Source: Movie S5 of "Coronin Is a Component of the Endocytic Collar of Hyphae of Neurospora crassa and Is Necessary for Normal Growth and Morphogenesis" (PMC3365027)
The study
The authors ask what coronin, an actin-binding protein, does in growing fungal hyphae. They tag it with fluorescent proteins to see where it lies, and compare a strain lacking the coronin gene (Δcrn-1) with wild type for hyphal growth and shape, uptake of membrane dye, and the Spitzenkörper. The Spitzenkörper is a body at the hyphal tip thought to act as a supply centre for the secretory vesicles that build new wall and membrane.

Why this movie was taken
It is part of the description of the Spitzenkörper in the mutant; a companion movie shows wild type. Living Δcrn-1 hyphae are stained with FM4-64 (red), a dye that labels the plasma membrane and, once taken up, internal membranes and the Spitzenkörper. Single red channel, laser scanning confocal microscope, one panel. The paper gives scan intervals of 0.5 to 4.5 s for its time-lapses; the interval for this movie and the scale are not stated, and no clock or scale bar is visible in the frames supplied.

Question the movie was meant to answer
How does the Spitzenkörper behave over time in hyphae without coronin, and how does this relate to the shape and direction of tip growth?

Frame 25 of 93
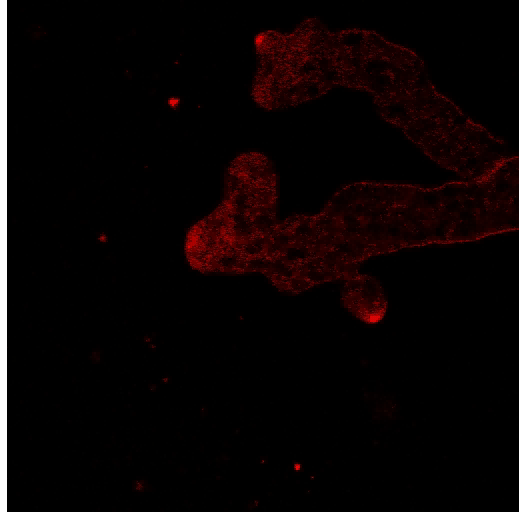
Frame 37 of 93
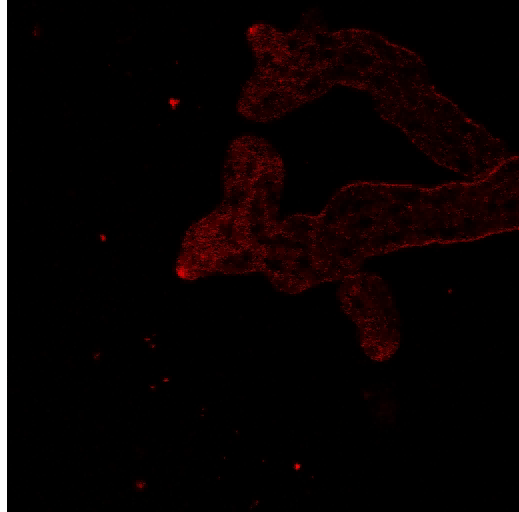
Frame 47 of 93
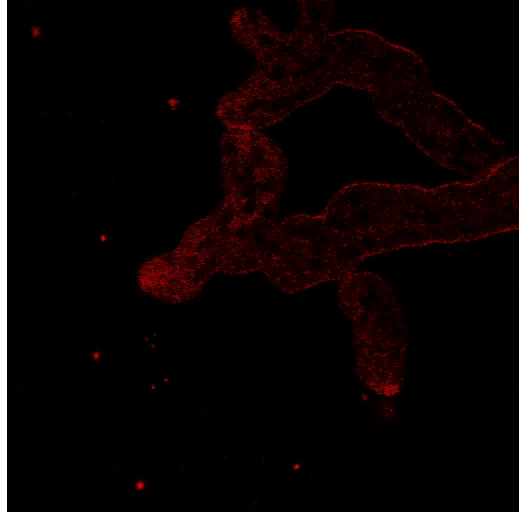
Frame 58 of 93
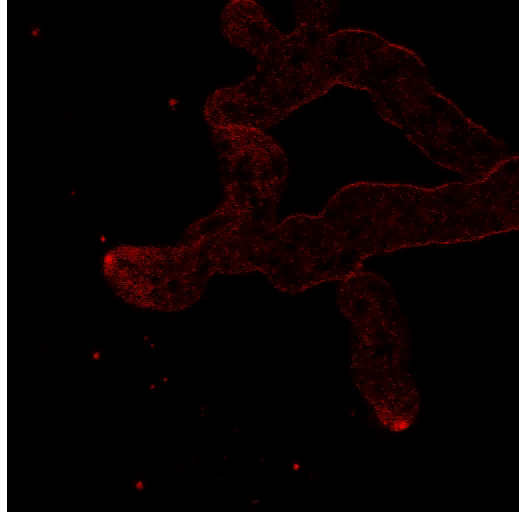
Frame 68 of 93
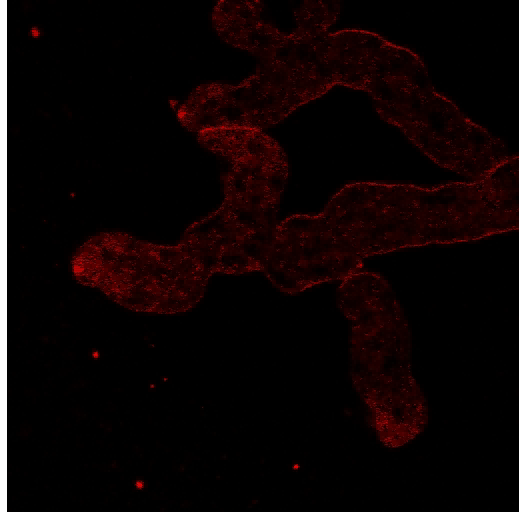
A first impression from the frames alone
After dispersal, Spitzenkörper often re-form at the corners of a flattened apex rather than at its centre. Seen: the upper apex first flattens, then gains FM4-64 spots at both corners (frames 22-25). The lower front also flattens, and around frame 29 it shows dye at both corners before one corner wins. Its later split again puts dye at two edges with a lagging notch between them. At frames 90-93 the fork arm's end has flattened with two corners, like the upper apex just before it forked. Inference: new foci may be favoured where membrane curvature is high or wall stress differs, so shape would feed back on polarity. Losing a centred focus would then predispose the tip to fork. The notes record each event but do not state this repeated rule. The alternative is that a small focus forms first and creates the corner by local growth.

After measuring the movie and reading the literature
Lost growth centres sometimes return at tip corners
In three of four blunted tips in one movie of a coronin-lacking fungus, the dye-marked vesicle body became clear at one or both corners rather than the middle, as in known tip splitting, but a blunt tip in the paper's own supplementary figure regains it at the centre, so this is not a rule.

What would decide this finding, whether shape places the new Spitzenkörper, cannot be tested here: nothing imposes shape, and only a membrane dye is imaged. The simpler claim, that foci favour corners of flat fronts, holds for 3 of 4 fronts in one movie of two neighbouring hyphae and is contradicted by Fig. S1.

The best case is the upper hypha. Dye disperses, the front flattens and notches, and foci appear at the top corner (strong) and bottom corner (brief, weaker) while the centre is dim. The lower front gains one focus, at its low corner; the other corner has only a faint crescent. In the later split two shoulders carry dye, but the upper focus never left the front, so only the lower is new. The fork arm flattens, with faint dye at its lower corner near the end.

I first found shape before dye at four of four testable sites. Varying curvature scale, thresholds and dye reference cut this to two of six clear sites, by about 4-20 s, one faint, and three unresolved or untestable. Broad apical dye was present at some sites before corners formed. A patch of secretion too weak to see could therefore come first. Prior growth was not a reliable predictor (p=0.06, and low at one site), and in the lower front it followed dye.

Elsewhere the pattern is mixed. Fig. S1 shows a blunt tip regaining its focus near the centre. The lower tip in this movie regathers dye at the leading point of a rounded front before shifting sideways. S3's narrow tip re-forms near its apex. S2 and S4 show single off-centre returns by eye. S6 has no complete loss in sampled frames. The two-corner return repeats in 0 of 4 other movies.

The paper reports instability, isotropic growth and a Spitzenkörper that seems to split, with both shoulders of this hypha arrowed in Fig. 7D. PMC6613077 describes two bulges, dissolution and two daughter Spitzenkörper after collision, and summarises loss then sequential return in free apical branching.

Verdict: real corner foci in some blunted Δcrn-1 tips, best read as known apical branching or turning. What remains new is a small case without coronin or visible obstacle. No causal or general claim is supported.

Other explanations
A. Curvature or wall stress attracts the new focus: about 10%. For: curvature before dye at 2 of 6 sites clearly. Against: Fig. S1 central return; only one corner wins in the lower front; weak and threshold-dependent at the fork arm; early shoulder growth implies secretion is already there.
B. Focus or undetected polarity patch first, then corner by local growth: about 40%, cannot be excluded. Clear dye came first at no site where order was resolved, but broad apical dye was present early (dye/body), and excess growth preceded dye in the split (72 vs 74-76), so hidden secretion is plausible. In the lower front, excess growth (31) followed dye (28-29), against 'growth always first'.
C. Splitting or shifting of the old focus, the paper's wording: about 60% for the frame 66-76 split, since dye never left its front; unlikely for the upper top corner, where dye fell to baseline.
D. Memory of the old off-centre position: possible for the upper top corner.
E. Artefact of outline, focus or thresholds: low for the corner foci, but substantial for the exact timing.

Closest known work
Nearest, PMC6613077 (opened): in Neurospora hitting a wall head-on the apex makes two bulges, the Spk dissolves, then two daughter Spks nucleate, one per bulge (37 events). It also summarises free apical branching (its ref. 70, not opened): Spk disappears, about 45 s of slower isotropic growth, one Spk, a second about 7 s later. Same: loss, broadening, two foci. Left as new: the case without coronin and without a visible obstacle, and a rough shape-versus-dye timing at few sites. Others: PMC3265482 (passages opened), frequent apical branching without Spk in Δbud-6 and Δbni-1; PMC12387980 (queried, no matching passage); PMC4371639 (search opening only). None found testing curvature before re-formation, in 5 abstract searches.

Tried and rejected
Fixed-threshold outlines replaced by local half-maximum edges (26); a check crashed. Claim that shape came first at four of four testable sites withdrawn after the sweep in a check. Claim that the fork arm has no signal softened to faint and threshold-dependent. Rounded-tip test first returned no outline (39, wrong seed point), then worked (41): central regathering then sideways shift. Both-corners at frame 29 rejected. By eye: the lower branch keeps or shifts dye to one side and leaves a rounded shoulder empty (35); the upper hypha's lower arm loses its focus at 31-37 and regains one at its blunt left corner at 38-40 (36); S4's lower-shoulder focus is brief (32).

